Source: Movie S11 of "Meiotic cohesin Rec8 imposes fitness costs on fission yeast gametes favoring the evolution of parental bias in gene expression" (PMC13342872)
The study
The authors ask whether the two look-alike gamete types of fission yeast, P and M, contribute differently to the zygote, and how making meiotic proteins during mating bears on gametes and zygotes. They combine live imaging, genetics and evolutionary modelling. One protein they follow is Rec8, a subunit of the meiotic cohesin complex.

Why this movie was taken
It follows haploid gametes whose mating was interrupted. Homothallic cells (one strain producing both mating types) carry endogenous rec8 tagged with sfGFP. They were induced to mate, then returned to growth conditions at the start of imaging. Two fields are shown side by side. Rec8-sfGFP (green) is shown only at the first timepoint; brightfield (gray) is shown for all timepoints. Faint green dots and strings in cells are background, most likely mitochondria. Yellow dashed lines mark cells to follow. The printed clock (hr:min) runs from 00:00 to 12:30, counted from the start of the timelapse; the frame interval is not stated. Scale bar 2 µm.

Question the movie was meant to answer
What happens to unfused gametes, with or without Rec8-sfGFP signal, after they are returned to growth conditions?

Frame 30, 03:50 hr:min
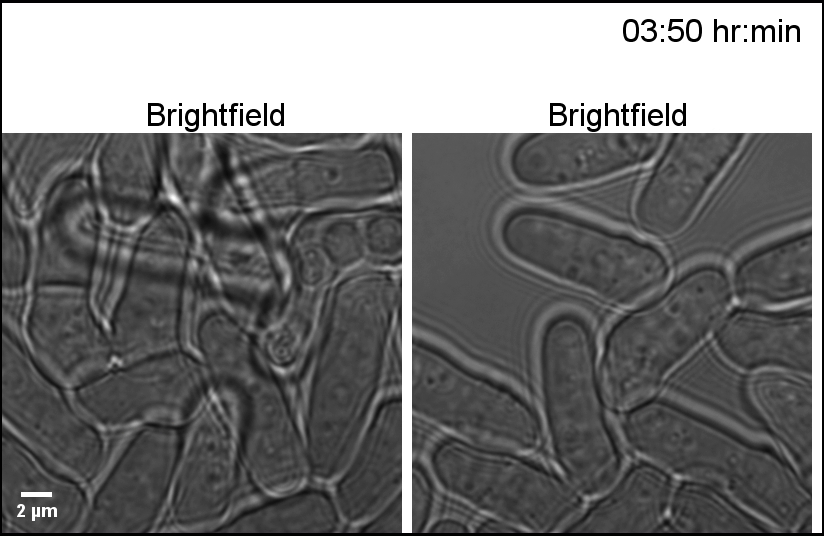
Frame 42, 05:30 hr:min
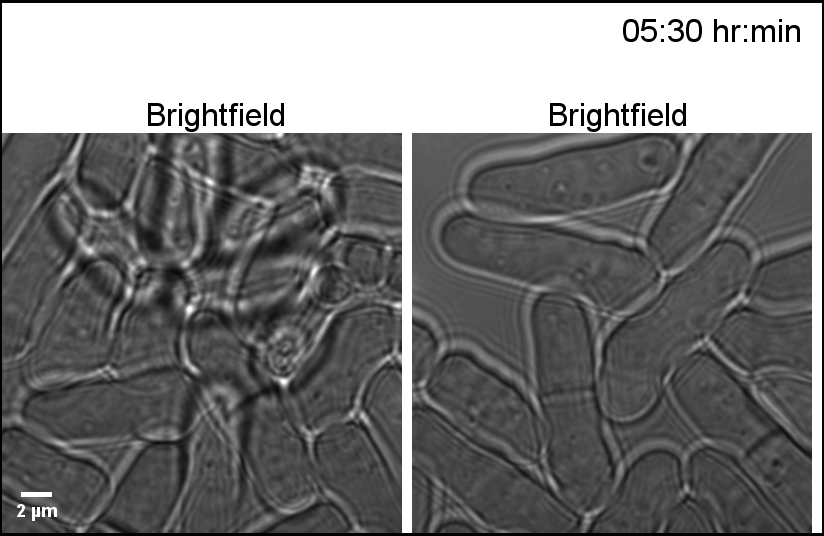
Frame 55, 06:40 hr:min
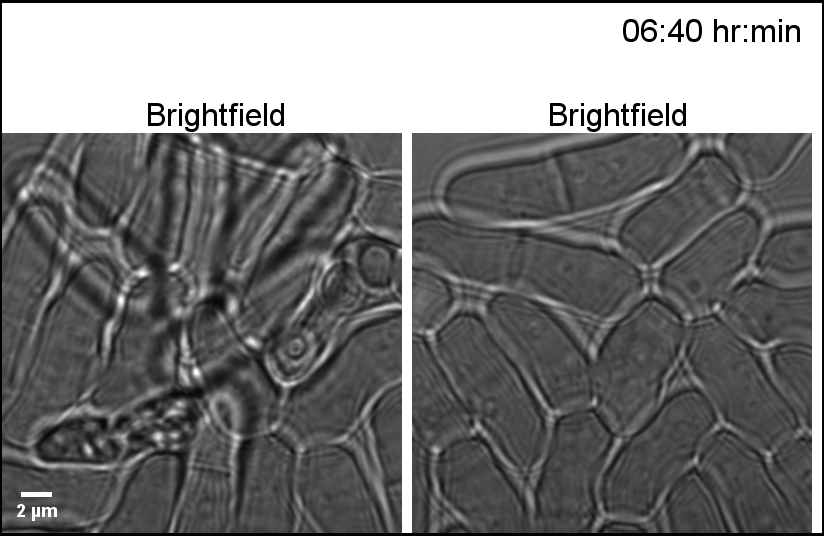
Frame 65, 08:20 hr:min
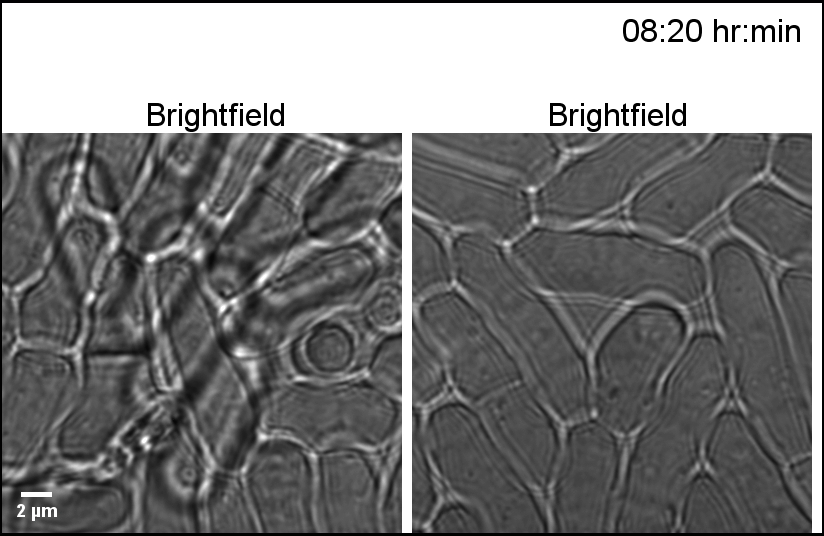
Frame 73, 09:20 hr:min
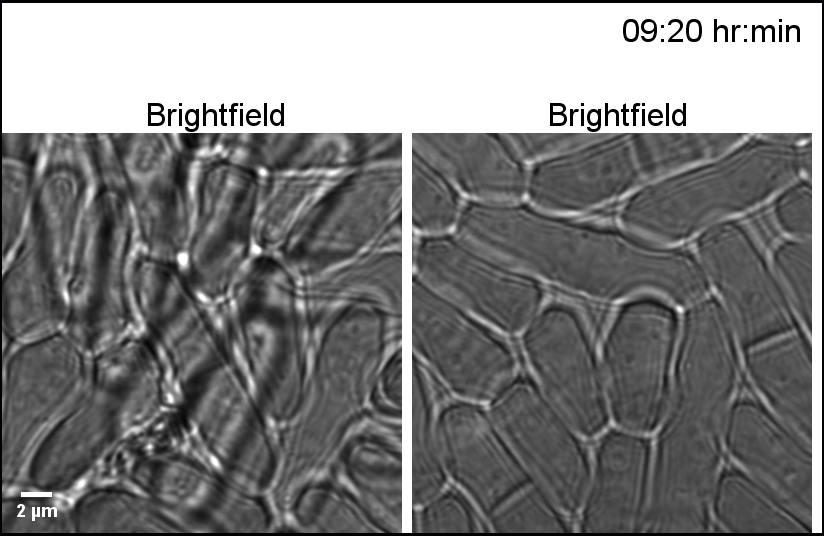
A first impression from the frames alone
A weakly Rec8-positive gamete collapses within about 10 min of a faint septum appearing, both halves together. Seen: the gamete regrows to about 13 µm and shows a faint transverse septum at 06:20. At 06:30 its whole length is shrunken and coarsely granular, and it never recovers. Inference: collapse of both halves suggests a septum that was still open, or a wall that failed during cytokinesis. Missegregation alone would more usually give a slower death. A wall thinned by fusion-type glucanases at an earlier mating contact is an attractive alternative, because this cell met a curled, projection-like end at 00:00.

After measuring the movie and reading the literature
Rec8-carrying yeast gamete bursts at its first division
One fission yeast cell that had made the meiotic protein Rec8 for an unfinished mating went back to growing, built its first dividing wall and burst by the next frame, 10 minutes later; the paper already shows and counts this event, and why the cell burst cannot be told from the movie.

What cannot be tested comes first. The movie has no membrane dye, septum stain, chromatin or fusion-site marker, and one frame per 10 min. The cause of the burst is therefore untested, and everything below concerns one cell.

Fission yeast gametes that fail to fuse can return to dividing. The movie asks whether having made Rec8, a meiotic cohesin subunit, harms them. The first reader noticed that the left-hand gamete collapses just after a septum appears. That is seen: the cell grows from about 6 to 13.7 um over six hours, has no septum at 06:10, a mid-cell septum at 06:20, and is granular from end to end at 06:30. Held stills are copies, so 'both halves together' means only within the same 10 min. The halves look different afterwards, which does not favour a single shared compartment.

I timed seven surviving divisions in the same movie. Their septa took 20 (one), 30 (five) or 40 min (one) from first sight to separation. The dying cell's septum was 0-20 min old. It thus failed earlier than six of seven; the seventh, the other outlined Rec8-positive gamete, overlaps. Published wild-type timing, about 22 min to close and 15 more to begin separating, leaves an open septum and a just-closed one about equally likely. Separation-stage lysis, the commoner kind, is not excluded.

The event is the paper's own example. Figure 3B, 'Lysis', shows this cell at 6.3 h with its septum and at 6.5 h collapsed, and the legend says it lyses at first division. Lysis and arrest together affect 6.7% of Rec8-expressing against 0.3% of non-expressing gametes. The authors' account, disturbed mitosis, rests on rec8-dependent viability loss and loss of heterozygosity in populations. Against a simple dose reading, a brighter Rec8-positive neighbour divided and was intact at 06:20.

The first reader's attractive alternative, a wall thinned by fusion enzymes at a mating contact, has a visible contact with a curled, out-of-focus object and a precedent in mutant zygotes. But the Rec8-dependent loss arises in cells lacking Fus1, and rec8-deleted mated gametes keep viability. Wall thinning is not needed for the population effect; it is unexcluded for this cell.

Verdict: real, correctly seen, already shown and counted by the authors. What remains is a septum-age hint from one cell, which would need 1 min imaging of many Rec8-positive divisions with membrane and septum stains.

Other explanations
1. Septum still open, one shared failure (about 40%). For: septum 0-20 min old at collapse; published wild-type septation takes 22.4 +/- 2.4 min with separation 14.5 +/- 2.4 min later. Against: septum spans the width in the focal plane at 06:20 (a ring can look so); halves look different after collapse; sampling allows two sequential failures; other strain and medium. 
2. Failure of a closed septum or at the start of daughter separation (about 40%). For: separation-stage lysis is the usual form with glucan synthase inhibitors and in ync13/rga7/rng10 mutants; 1 of 7 control timings overlaps. Against: 6 of 7 controls separated later than the lysed cell's age range. 
3. Wall thinned by fusion-type glucanases at the old contact (about 10%). For: a contact is visible; aberrant fusion attempts lyse zygotes. Against: Rec8-dependent loss occurs in fus1-delta cells that cannot fuse, and mated rec8-delta P-gametes keep viability; the cell grew from 6 to 13.7 um over 6 h without bursting. None of this excludes it for this individual. 
4. Crowding or phototoxicity (about 10%). For: the field piles up. Against: 7 of 7 followed neighbours divided. 
5. Movie artefact (<1%): collapse is local and persists over independent time points.

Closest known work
Nearest: PMC13342872 (opened), the source paper: the same cell and event, with rates and rec8 dependence. Left over: only the comparison of septum age with seven surviving divisions. 
PMC8706178 (opened): division-linked lysis with septation timing under echinocandins; drug-induced and at separation onset, not in gametes. 
PMC12574955 (opened): ync13, rga7, rng10 mutants lyse at daughter separation, including both daughters; septum mutants, not Rec8. 
PMC7815208 (opened): lysis from aberrant fusion attempts in mutant zygotes; supports the glucanase rival in principle, but not at a later mitosis. 
PMC9671092 (abstract only): fusion focus confines wall digestion and prevents lysis. 
PMC7138332 (abstract only): Rec8 forced into budding yeast mitosis lowers fitness; no lysis in the abstract.

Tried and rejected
Ordering the death of the halves by texture: both jump in the same frame. Finding a remaining septum after collapse: ridge values dominated by granules. Placing the breach relative to the 00:00 contact: no leak or bulge resolved. Automatic septum timing for a sixth division: the window caught a side wall, so it failed and was timed by eye. A strict claim that lysis precedes the separation age was dropped: 1 of 7 controls overlaps. Rec8 brightness as a predictor: the brighter neighbour survived, pixels saturated. Searches for Rec8/uniparental disomy in vegetative fission yeast and refed-gamete lysis gave nothing closer.

